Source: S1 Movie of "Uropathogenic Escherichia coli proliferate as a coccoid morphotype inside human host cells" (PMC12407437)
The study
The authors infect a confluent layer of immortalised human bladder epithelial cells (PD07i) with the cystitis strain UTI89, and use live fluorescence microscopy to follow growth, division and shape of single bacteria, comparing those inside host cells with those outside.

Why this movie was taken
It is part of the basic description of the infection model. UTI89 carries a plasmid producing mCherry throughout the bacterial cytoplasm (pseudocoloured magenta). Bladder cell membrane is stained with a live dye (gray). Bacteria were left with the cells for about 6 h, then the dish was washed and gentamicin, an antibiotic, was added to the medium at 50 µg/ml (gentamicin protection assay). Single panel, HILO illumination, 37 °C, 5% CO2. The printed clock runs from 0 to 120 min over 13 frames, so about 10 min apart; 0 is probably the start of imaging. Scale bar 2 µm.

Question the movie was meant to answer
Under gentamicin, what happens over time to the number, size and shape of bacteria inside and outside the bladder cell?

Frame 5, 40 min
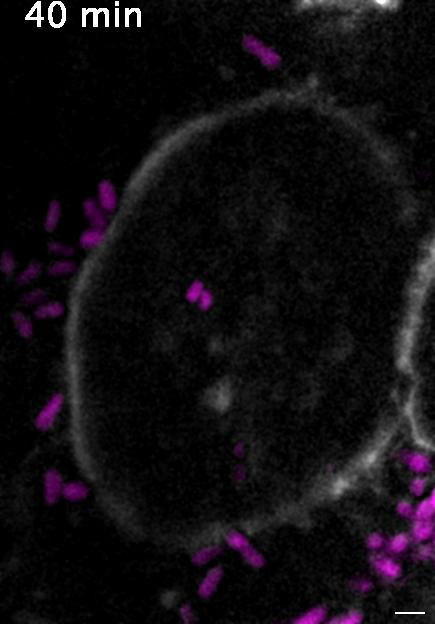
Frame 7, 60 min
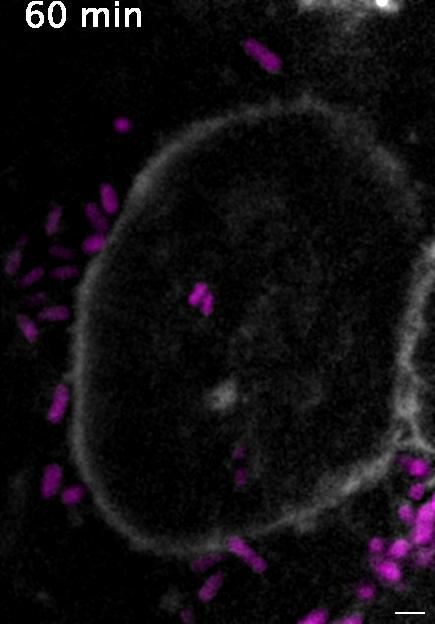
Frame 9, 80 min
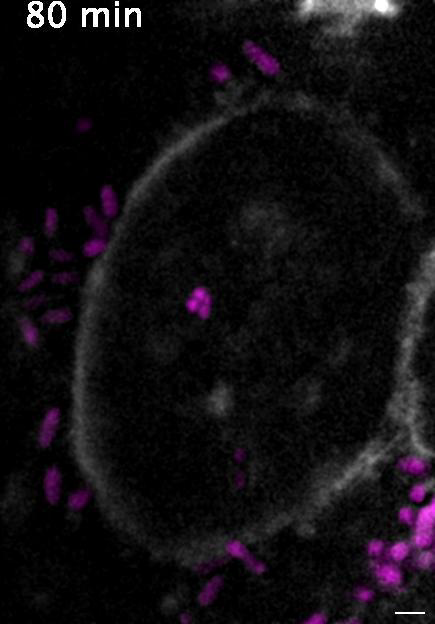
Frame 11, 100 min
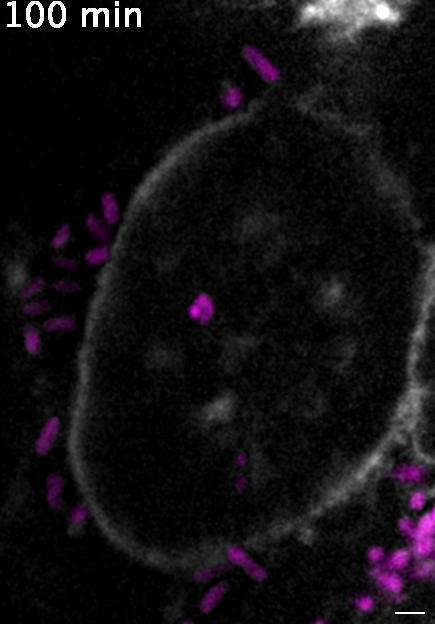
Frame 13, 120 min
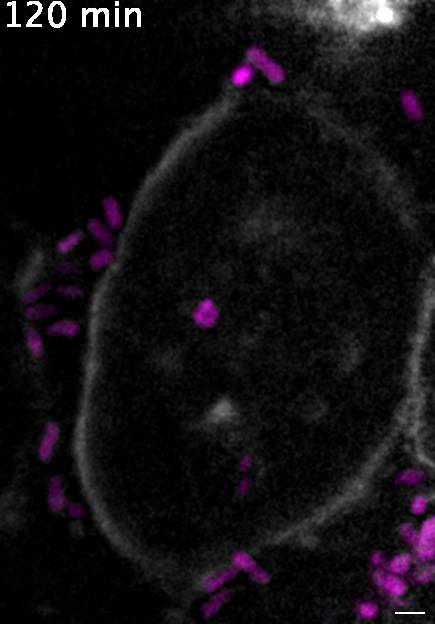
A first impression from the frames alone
A rod-shaped body carries membrane dye but little mCherry, possibly a permeabilised extracellular bacterium. Seen: from about 70 to 80 min, membrane dye builds up at the outer edge of this rod group, near a dim mCherry rod. By 110 and 120 min an elongated dye-stained body, about 2.5-3 µm long with little or no mCherry, lies there among rods that keep their mCherry. Known: an intact Gram-negative outer membrane limits entry of many lipophilic dyes, and a breached envelope loses cytoplasmic protein. Inference: one bacterium may have lost its cytoplasm and gained dye under gentamicin, a rare exception to arrest without lysis. A scrap or protrusion of host membrane is a strong alternative, and identity with the earlier rod is not proven.

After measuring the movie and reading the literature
Stained body beside bacteria is probably host membrane
One rod-like body stained with membrane dye does appear among antibiotic-treated bacteria outside one bladder cell, but it is more likely a fold or scrap of host membrane than a bacterium that leaked its contents, and the test that would prove either is missing.

What would decide this case is missing: neighbouring planes, a dead-cell dye and a no-gentamicin control. So the cause stays untested, and all below concerns one body beside one host cell.

The first reader saw something real. At the outer edge of the bacteria on the host's left flank, membrane dye rises from about 50 min and forms an elongated body by 110 min. In a drift-corrected box dye goes from under 2 to 38 gray levels, and mCherry inside is zero within display limits. A dim mCherry rod overlapped this place at 70 min and was gone at 80 min.

That this rod lost its cytoplasm and gained dye is not what the measurements favour. Its mCherry sum climbs 36, 48, 56, 104 and then reads zero, as a loose rod leaving focus would, though sudden lysis could too. A second mCherry body is already present at 50-60 min, and at 80-90 min mCherry lies about 1.2 µm from the dye centre. The body is 3.07 by 1.27 µm at 110 min, against 1.37 by 0.80 µm for the rod at 70 min. Of 11 mCherry objects in the group at 70 min, two are gone at 80 min: this one, and a loose rod with no dye at all. A dye-overlapped rod keeps its mCherry in 6 of 6 frames.

Dye also rises along the outer margin below the body, and mCherry-free dye patches lie outside the host elsewhere from the first frame. S1 Fig shows host ruffles, protrusions and an apparent scrap among extracellular bacteria. Host membrane, with a loose rod leaving focus, is my best explanation, at about 70%.

Several results go against it. The outline is rod-like, the length fits a bacterium, the body is brighter than the other extracellular patches listed, the margin band dips to about 4 at 80 and 100 min, and no bright bridge to the host is seen. The 80-90 min mCherry lies roughly on the body's later axis. I give a bacterial ghost about 16% and an arriving dark bacterium about 11%.

The paper does not report the event in the passages read. S8 Fig a seems to show this same cell, but its crop leaves the body out. Other movies opened have no dye channel. If it were a ghost, aminoglycoside permeabilisation of single E. coli is known (PMC7406350), and gentamicin arrest without lysis too (PMC2749335). Interest is low.

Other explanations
(a) One gentamicin-treated bacterium lost its cytoplasm and gained dye: about 16%. For: dye and mCherry coincide at 70 min (centroids 0.15 µm apart); dye stays while mCherry goes to 0; 3.0 µm fits the paper's extracellular sizes (mean 2.59 µm; plot); the 80-90 min mCherry ball lies roughly on the later long axis, so a tilted half-emptied rod is geometrically possible (inference). Against: 1 of 11 objects at most; width; mCherry rises before loss; second mCherry body; dye along the margin. Needed test, PI/SYTOX or brightfield, unavailable.
(b) A dead or plasmid-free dark bacterium, already stained, drifts in: about 11%. For: outline, no mCherry, other loose bodies move. Against: width, compact-to-long change, halo.
(c) Bleed-through, codec or display artefact: about 3%. Against: dye is brightest where mCherry is zero, and persists for 6-8 frames.

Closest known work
Nearest opened: PMC7406350: aminoglycoside-treated single E. coli take up propidium iodide, often in large bursts. Same: envelope failure of single E. coli under this drug class. Different: PI traces under kanamycin, no membrane dye, no host cell. Left as new if the ghost reading were true: only the setting (UPEC beside a bladder cell, membrane dye plus mCherry loss), n = 1.
PMC12407437 (source, opened): S1, S5 and S8 Figs show host-associated membrane-dye bodies; no event like this described.
PMC2749335 (opened): gentamicin halts or slows Min oscillation without lysis; no membrane dye.
PMC10865782 (abstract only): phage-lysed E. coli leave a rod-shaped ghost; different cause.
PMC7224572 (abstract only): epithelial ruffles around Salmonella; different bacterium.

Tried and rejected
Bleed-through or codec artefact: rejected, dye is strongest where mCherry is zero. Drift bringing an existing stained body into view: rejected as full cause, the drift-corrected box reads 0.4-0.7 at 0-30 min while inside the field. Gradual mCherry leak with reciprocal dye gain: not seen, mCherry rises to 70 min then drops to 0 in one step. Bright bridge to host membrane: not found, only a weak margin band that dips at 80 and 100 min. Same event in other rods of the group: 0 of the other 10 objects. Repeat elsewhere: no dye channel in the three movies opened. S8 Fig a checked as a second view of this cell: crop excludes the body. Literature searches: no match. A check failed on an import; the end of a check's output, including the S8 object count, was cut off and is not used.

